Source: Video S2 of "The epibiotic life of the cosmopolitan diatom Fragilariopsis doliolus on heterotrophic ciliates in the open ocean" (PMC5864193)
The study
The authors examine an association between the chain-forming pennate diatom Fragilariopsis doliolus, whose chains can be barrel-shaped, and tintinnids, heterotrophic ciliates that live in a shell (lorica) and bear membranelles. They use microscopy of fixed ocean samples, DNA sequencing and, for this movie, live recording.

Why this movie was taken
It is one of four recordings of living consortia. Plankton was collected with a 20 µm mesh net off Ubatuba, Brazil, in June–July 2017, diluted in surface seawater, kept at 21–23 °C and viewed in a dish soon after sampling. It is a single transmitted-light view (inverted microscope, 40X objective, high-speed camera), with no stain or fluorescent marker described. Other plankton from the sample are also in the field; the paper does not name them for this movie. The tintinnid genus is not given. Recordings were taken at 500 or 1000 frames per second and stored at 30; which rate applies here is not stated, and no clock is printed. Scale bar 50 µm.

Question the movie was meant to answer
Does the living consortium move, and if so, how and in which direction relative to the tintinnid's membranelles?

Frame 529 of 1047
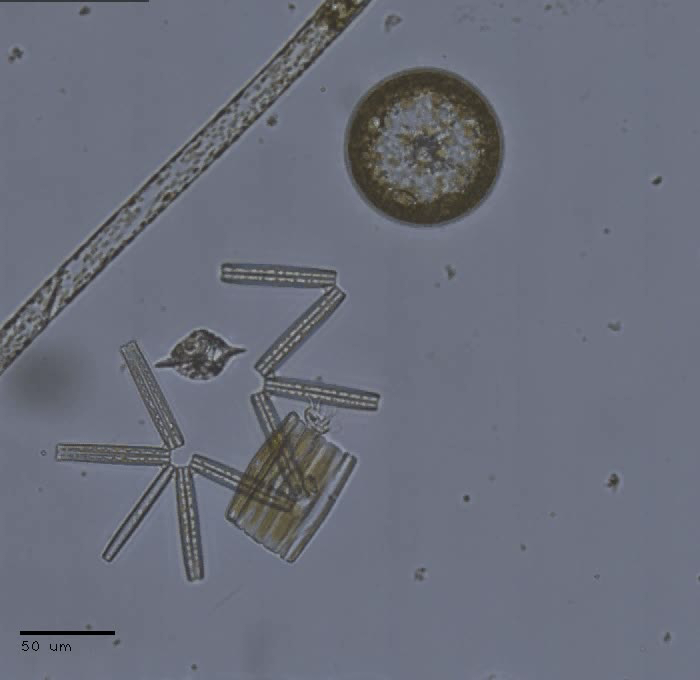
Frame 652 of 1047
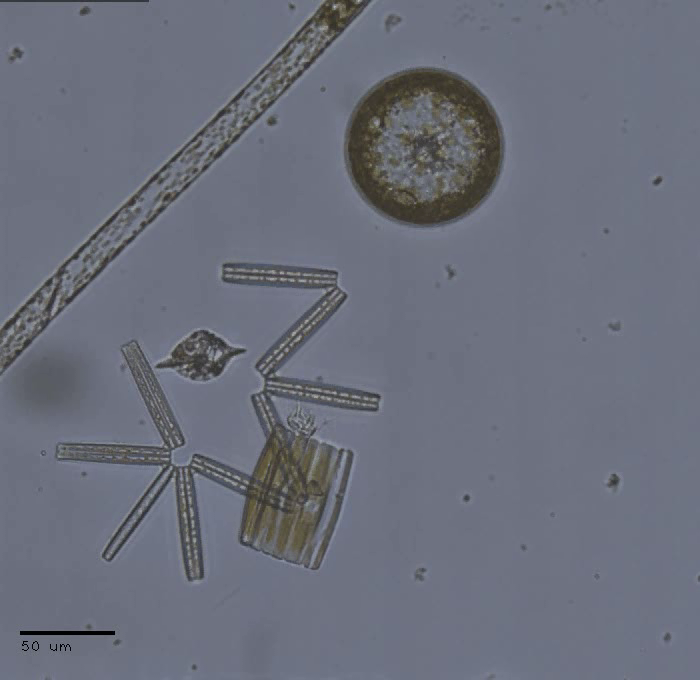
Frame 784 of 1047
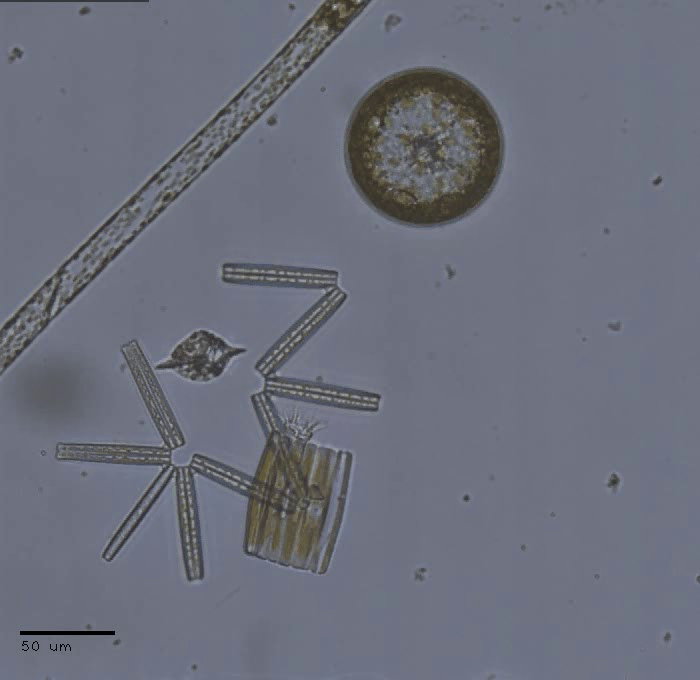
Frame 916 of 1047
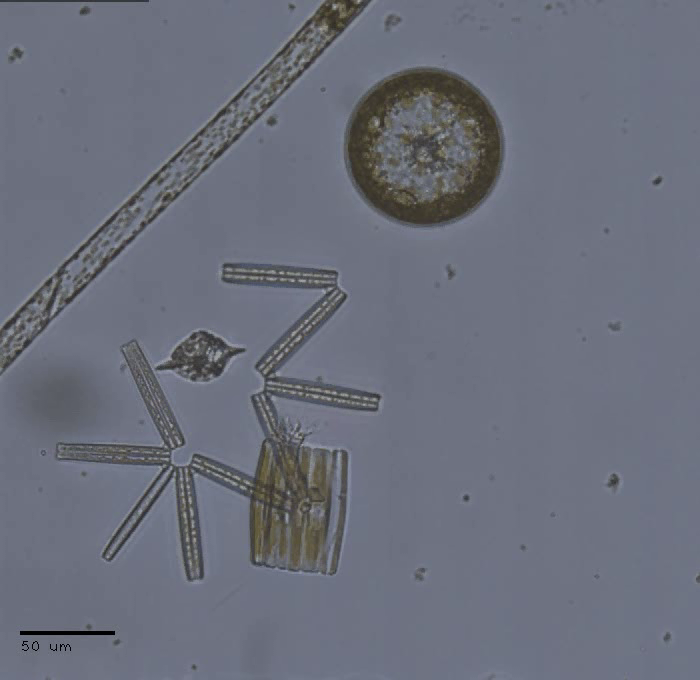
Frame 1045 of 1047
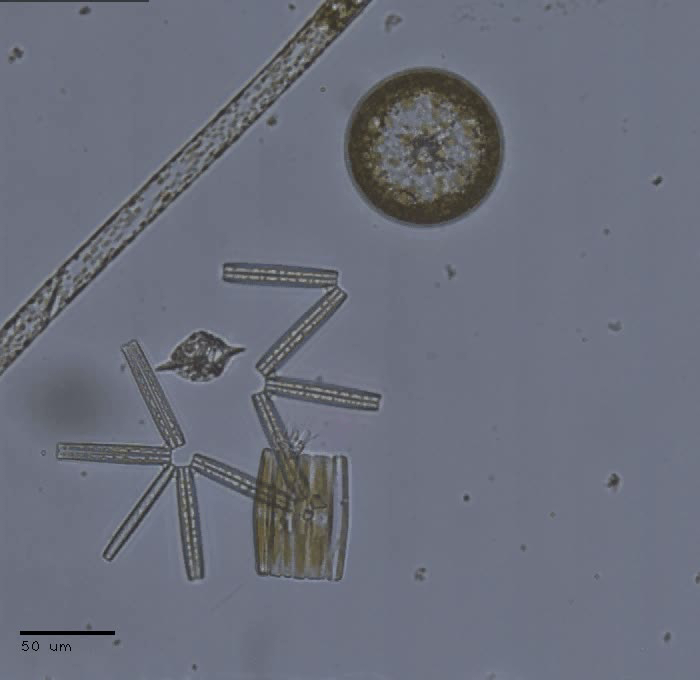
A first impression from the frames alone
The ciliate throttles thrust by changing stroke form as well as stroke rate. Seen: from 784 to 916 the strokes keep almost the same interval (about 36-38 frames), but travel per stroke falls to about 0.7 µm, half its best. On the trackable side the membranelles look nearly as straight going out as coming back, and they swing less far sideways. By 1045 the asymmetric sweep returns and travel per stroke rises to about 1.1 µm. Established: at low Reynolds number a stroke that retraces its path gives little net thrust. Inference: the tintinnid may idle its load by making the beat more reciprocal, a gear separate from frequency. Only one side of the tuft was followed, so a change in beat plane or added drag is possible.

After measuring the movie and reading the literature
Ciliate's slowest strokes look more two-way
While backing up with its diatom barrel, one tintinnid had three very short-travel strokes in a row at an unchanged beat interval, and in two of the three its visible paddles swept out nearly as straight as they swept in; whether that shape caused the slowing is untested.

The slow spell is real; the stroke change within it is visible in two of its three beats; the causal claim failed the one broad test available. The deciding tests (two-sided three-dimensional tip paths, flow tracers, the ciliate without diatoms) cannot be made from this movie.

After rigid registration of the barrel (edges stable) and removal of shared image jitter measured on a static centric diatom, the beats starting at 785, 821 and 855 carry it only 0.43-0.48 µm along its axis. They have the three lowest total travels of 34 beats. The next four give 0.80-1.08 µm. Beat interval hardly moves (34-36 frames, then 30-36).

Extended membranelles normally sweep inward and forward, then return curled. In beats 821 and 855 the outgoing membranelle on the readable side is nearly as straight and visible as the ingoing one (ratio 0.84 and 0.92, against 0.29-0.58 in the other ten beats from 601 on), and lateral reach shrinks.

Against shape as cause: beat 785 is slow with a one-way stroke (0.29); beat 235 is two-way (0.90) yet travels 1.37 µm; the fast window 301-433 is no more one-way than the slow one; the ratio does not predict travel over 34 beats or the last 12. Other radii rank the beats differently. Backslip is nearly absent after correction, so forward-and-back cancellation is not seen. Smaller amplitude or a tilted beat plane remains open. Chain contact is less likely: the arm still overlaps the tuft when speed recovers, and coupling is weak.

Video S1, the only other movie measured, supports the idea in part. Swimming oral-end first, the consortium accelerates fourfold while the beat shortens from 30.5 to 26.4 frames, so most of the gain is travel per beat (0.56 to about 2 µm). Outer-radius tip motion goes from two-way to mostly outward (inward fraction 0.63 to 0.27). But the two inner radii show no significant trend, period follows speed as closely as shape does, and it is one steady run.

The most economical reading is graded ciliary reversal. Zero translation at intermediate reversal is modelled for Paramecium (PMC9946239), and graded reactions are reviewed in PMC8208649. "Idling the load" is untested. The paper labels S1 forward and S2 backward but gives no kinematics in the passages read; Fig. 1 and the supplements add none. What is new is one documented spell in one tintinnid: a new case of a known kind.

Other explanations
(1) Smaller amplitude or a tilted beat plane seen in projection. For: outermost angle drops to 74-80°; forward motion is weaker rather than cancelled. Against: beat 891 has the smallest angle (74°) yet travel has recovered to 0.81 µm; projected length is constant; a straight outgoing membranelle is directly visible. Not excluded from one view. 0.3.
(2) Drag, contact with the chain arms, or obstruction of the left membranelles. For: the arm lies against the tuft from about 780. Against: it still overlaps at 960-1047 after speed recovers; jitter-corrected chain motion in 785-891 is 12-17 nm rms and weakly coupled (r -0.15 to 0.45), no stronger than in 601-785. Distance to the dish floor is unmeasured. 0.18.
(3) Tracking, jitter or tilt artefact producing the dip. Against: two keyframe intervals agree, as does the disc-corrected track. Under 0.03.
(4) Beat rate alone. Against in S2: interval is 36 frames in slow beat 855 and faster beat 891. In S1 rate covaries with speed, but a 13% shorter beat cannot give a fourfold rise by itself. 0.04.
(5) Thrust diverted into turning. Explains low axial travel at 425-500, where total travel is near 1 µm, but not 785-890, where total travel is also lowest. 0.05.

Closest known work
Nearest opened: PMC9946239 (passages), a Paramecium model with flow measurements. Calcium reorients the beat so the cell swims backward, cilia revert asynchronously, and modelled translation is zero at intermediate reversal. Same: intermediate reversal gives low net thrust. Differs: flow direction over many somatic cilia, not the waveform of oral membranelles. Left as new: a per-beat record of membranelle stroke and travel in one backward-swimming tintinnid with a diatom load.
PMC8208649 (passages): review; graded avoiding reaction, power stroke turned anteriorward in backward swimming, asynchronous reversion. No tintinnid passage returned.
PMC11621555 (passages): Chlamydomonas switches between asymmetric (forward) and symmetric (reverse) waveforms through a calcium channel. Same: waveform rather than rate sets motion. Differs: a discrete flagellar switch; its symmetric wave propels in reverse rather than idles.
PMC12517402 and PMC12242449 (abstract openings only, not opened): Tetrahymena ciliary tip path; ciliary beating patterns.
Two searches for tintinnid swimming or membranelle beating returned no measurement of membranelle waveform; PMC7384128, oral ultrastructure, not opened. Older non-open tintinnid work could not be searched.

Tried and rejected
First registration drifted because the mask was offset by the montage label; replaced in a check. Global Fourier beat period was unstable (harmonics); replaced by ridge-matched beat times. Within-cycle velocity from uncorrected tracks suggested backslip in 785-891; the static disc shared the jitter, and after correction backslip nearly vanished. Stroke ratio versus travel over all S2 beats: no relation at any radius, axial or total travel. Outermost angle versus travel: none (rho 0.06 axial, 0.03 total). Overlapping membranelles and a different view of the ring may blur early beats; that is a possible excuse, not shown. Enclosed tip-path area was not measured: single membranelles could not be followed on both sides.

